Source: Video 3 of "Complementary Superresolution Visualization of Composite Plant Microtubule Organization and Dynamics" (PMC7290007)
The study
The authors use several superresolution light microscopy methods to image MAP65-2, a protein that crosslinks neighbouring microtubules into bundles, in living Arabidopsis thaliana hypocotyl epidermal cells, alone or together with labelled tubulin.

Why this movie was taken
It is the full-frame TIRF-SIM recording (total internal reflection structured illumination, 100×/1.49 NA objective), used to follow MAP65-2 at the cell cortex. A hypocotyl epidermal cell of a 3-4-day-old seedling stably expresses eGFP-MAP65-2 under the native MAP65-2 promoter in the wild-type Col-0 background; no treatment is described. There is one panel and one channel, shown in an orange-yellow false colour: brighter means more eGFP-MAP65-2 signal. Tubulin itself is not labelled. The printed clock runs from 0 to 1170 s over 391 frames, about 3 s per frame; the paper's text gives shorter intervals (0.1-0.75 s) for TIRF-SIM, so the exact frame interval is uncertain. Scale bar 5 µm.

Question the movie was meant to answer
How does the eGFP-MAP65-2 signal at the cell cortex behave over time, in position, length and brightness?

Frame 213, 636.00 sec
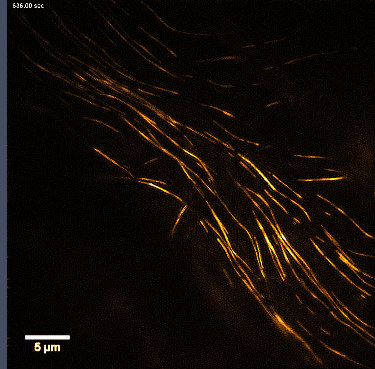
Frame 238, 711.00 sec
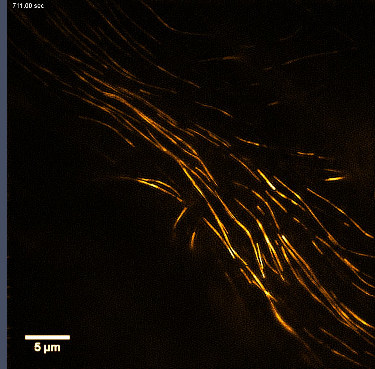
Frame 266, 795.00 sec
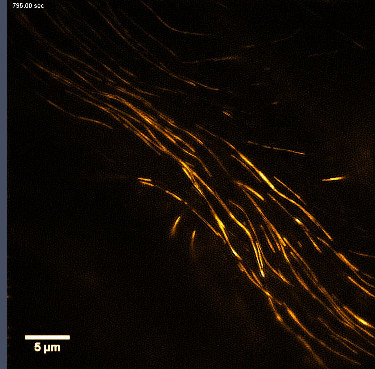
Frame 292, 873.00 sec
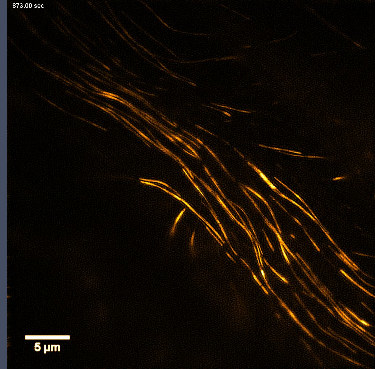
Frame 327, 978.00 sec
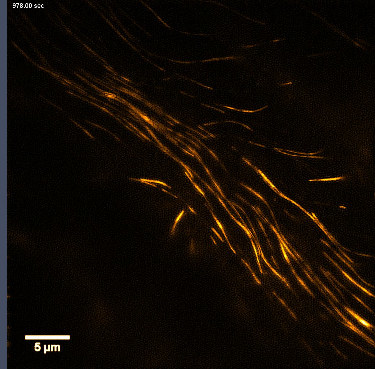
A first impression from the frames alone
Neighbouring strands stop along a shared transverse line, at first with a faint crosswise filament lying on it. Seen: in frames about 212-246 at least two adjacent strands end almost level with each other across the array. In frames 212-223 a very faint crosswise line and a small curved thread lie at that level, seeming to link the strand ends. In frames 335-391 a neighbouring strand on the outer side also ends near this level, leaving a lasting small spot there at 356-368. Established: katanin severs plant cortical microtubules preferentially at crossovers, and growing ends can stop at obstacles. Inference: a weakly labelled crossing microtubule, mostly invisible because it has little MAP65-2, may have set a line of severing or a barrier. A contour where the membrane leaves the TIRF field is the main alternative, although the ends look bright and abrupt, and tracks cross this level at other times.

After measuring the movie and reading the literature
Aligned microtubule bundle ends, possibly just coincidence
At one spot in one plant cell, two neighbouring bundles ended level with each other while a faint thread crossed there for about 35 frames, but such level ends are about as common as chance would give, and nothing shows that the thread stopped or cut the bundles.

No tubulin, polarity or height information exists for this site, so the cause of these ends cannot be tested; what follows concerns one site, two strands and one thread in one cell.

The picture is real. In frames 212-223 two adjacent MAP65-2 strands end at y about 279-282. The thread is real too: across x 253-290 at y 276-278, ridge contrast is 52 and 18 in its two halves against a background spread of 1.6. It starts looped and becomes taut, and is clear from about frame 200 to 234. At about one fifth of the strand brightness, it is best read as a sparsely decorated microtubule, which is inference.

The suggested line of severing is not supported. No strand was seen cut at the thread. The right end crept back gradually from y 286 to 280 over frames 166-194. The left end grew to 281-282, paused about six frames, shrank, regrew, then sat at 278-279 until about frame 280, some 45 frames after the thread was last detected. Across the movie, level neighbours make up 15.1% of nearby end pairs, against 13.7% expected for unrelated heights; at frames 211 and 221 they are 3 of 28 and 3 of 29. The alignment needs no common cause.

Some measurements go against me. The right end's plateau begins only one or two five-frame blocks before the thread is clear, and weaker crosswise signal appears in several earlier blocks, so the order is not secure. The right strand also leaves the level around frames 228-243, about when the thread goes. The left tip's pause happened with the thread present. A brief barrier or pinning effect therefore remains possible. A brighter crosswise track at y 225 lies among many strands, but that is a weak control.

MAP65-2 signal lasts only as long as the overlap between microtubules, as the paper states, so a stationary end can be where one partner stops. That would explain both plateaux, but is inferred.

Focus matters later: sharpness falls from 0.79 to 0.61 and strands below the level nearly vanish. For frames 335-391, loss from the TIRF field is a serious contributor, though sharp strands pass through the place at frames 160-170 and 298-308.

Video 2 shows a loosely similar group of ends, but with an unresolved band. Figure 9 boxes other regions. Pauses and catastrophes at steep encounters are already established, so even the surviving alternative would be one ordinary example.

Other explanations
1) Brief stalling or pinning of one or both ends at the thread, ~20%. For: left tip grew to 281-282, paused ~6 frames (216-221) and shortened with the line present (1 event), like PMC4715342; the right plateau (~194 to ~228-243) roughly matches the line's life (~200-234). Against: the left end's longest hold (~226-280) is mostly without the line; no enrichment of level ends.
2) Katanin severing along the line, ~3%. For: steep crossing; a lower fragment by the right strand retreats from its upper end at ~198-212. Against: 0 cuts seen at the line; the right end retreated gradually; MAP65-1 bundling inhibits katanin in vitro (stated in PMC10095862).
3) Membrane leaving the TIRF field as main cause at 212-246, ~12%; likelier as contributor after ~300. For: broad dim haze below the left end (FWHM 7.7 vs 3.3 px); strands per row below the level fall 4.8 to 0.8 while those above fall 7.9 to 3.5. Against: a strand runs sharply through the place at frames 160-170 and 298-308; ends are abrupt.
4) Reconstruction or codec artefact for the line, ~2%. For: nearly exactly horizontal. Against: local, curved at first, moves ~2-4 px, far above background.
5) Other or mixed, ~3%.

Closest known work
Nearest: PMC4715342 (opened, passages): steep encounters between Arabidopsis cortical microtubules cause pauses, then catastrophe, about 87% of catastrophes; the same as the most that could be claimed here, but with tubulin/EB1 labels and many events. Nothing clear is left as new: only one MAP65-2-labelled example of uncertain cause. PMC7290007 (source, opened): same movie, MAP65-2 end dynamics with static edges; no aligned-end claim. PMC10095862 (review, opened): katanin at crossovers, MAP65-1 protecting bundles; severing not shown here. PMC10630750 (opened): MAP65-2, -6, -7 on hypocotyl bundles; localisation only. PMC8211667, PMC5443160: abstract openings only.

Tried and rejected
Drift <=0.1 px between compared blocks, no repeated frames. Tip tracking: right strand unusable before ~155 and after ~240 because neighbours enter the corridor; its half-maximum readout jumps between 275 and 282 in frames 214-230, so only the 166-200 slope is used. Right-half width fit poor (FWHM 4.6), not used. Earlier left-half ridge values are contaminated by strands. The y~225 track (frames ~21-60), brighter than our line, has 7-11 strand peaks on its row, but peak counts do not prove that each strand crosses it, so it is a weak control. Profile fit of that track failed; the Video 2 band could not be fitted. The chance estimate assumes a flat distribution and unchecked skeleton endpoints. Not run: tubulin, katanin or z-section tests (no such data for this cell).

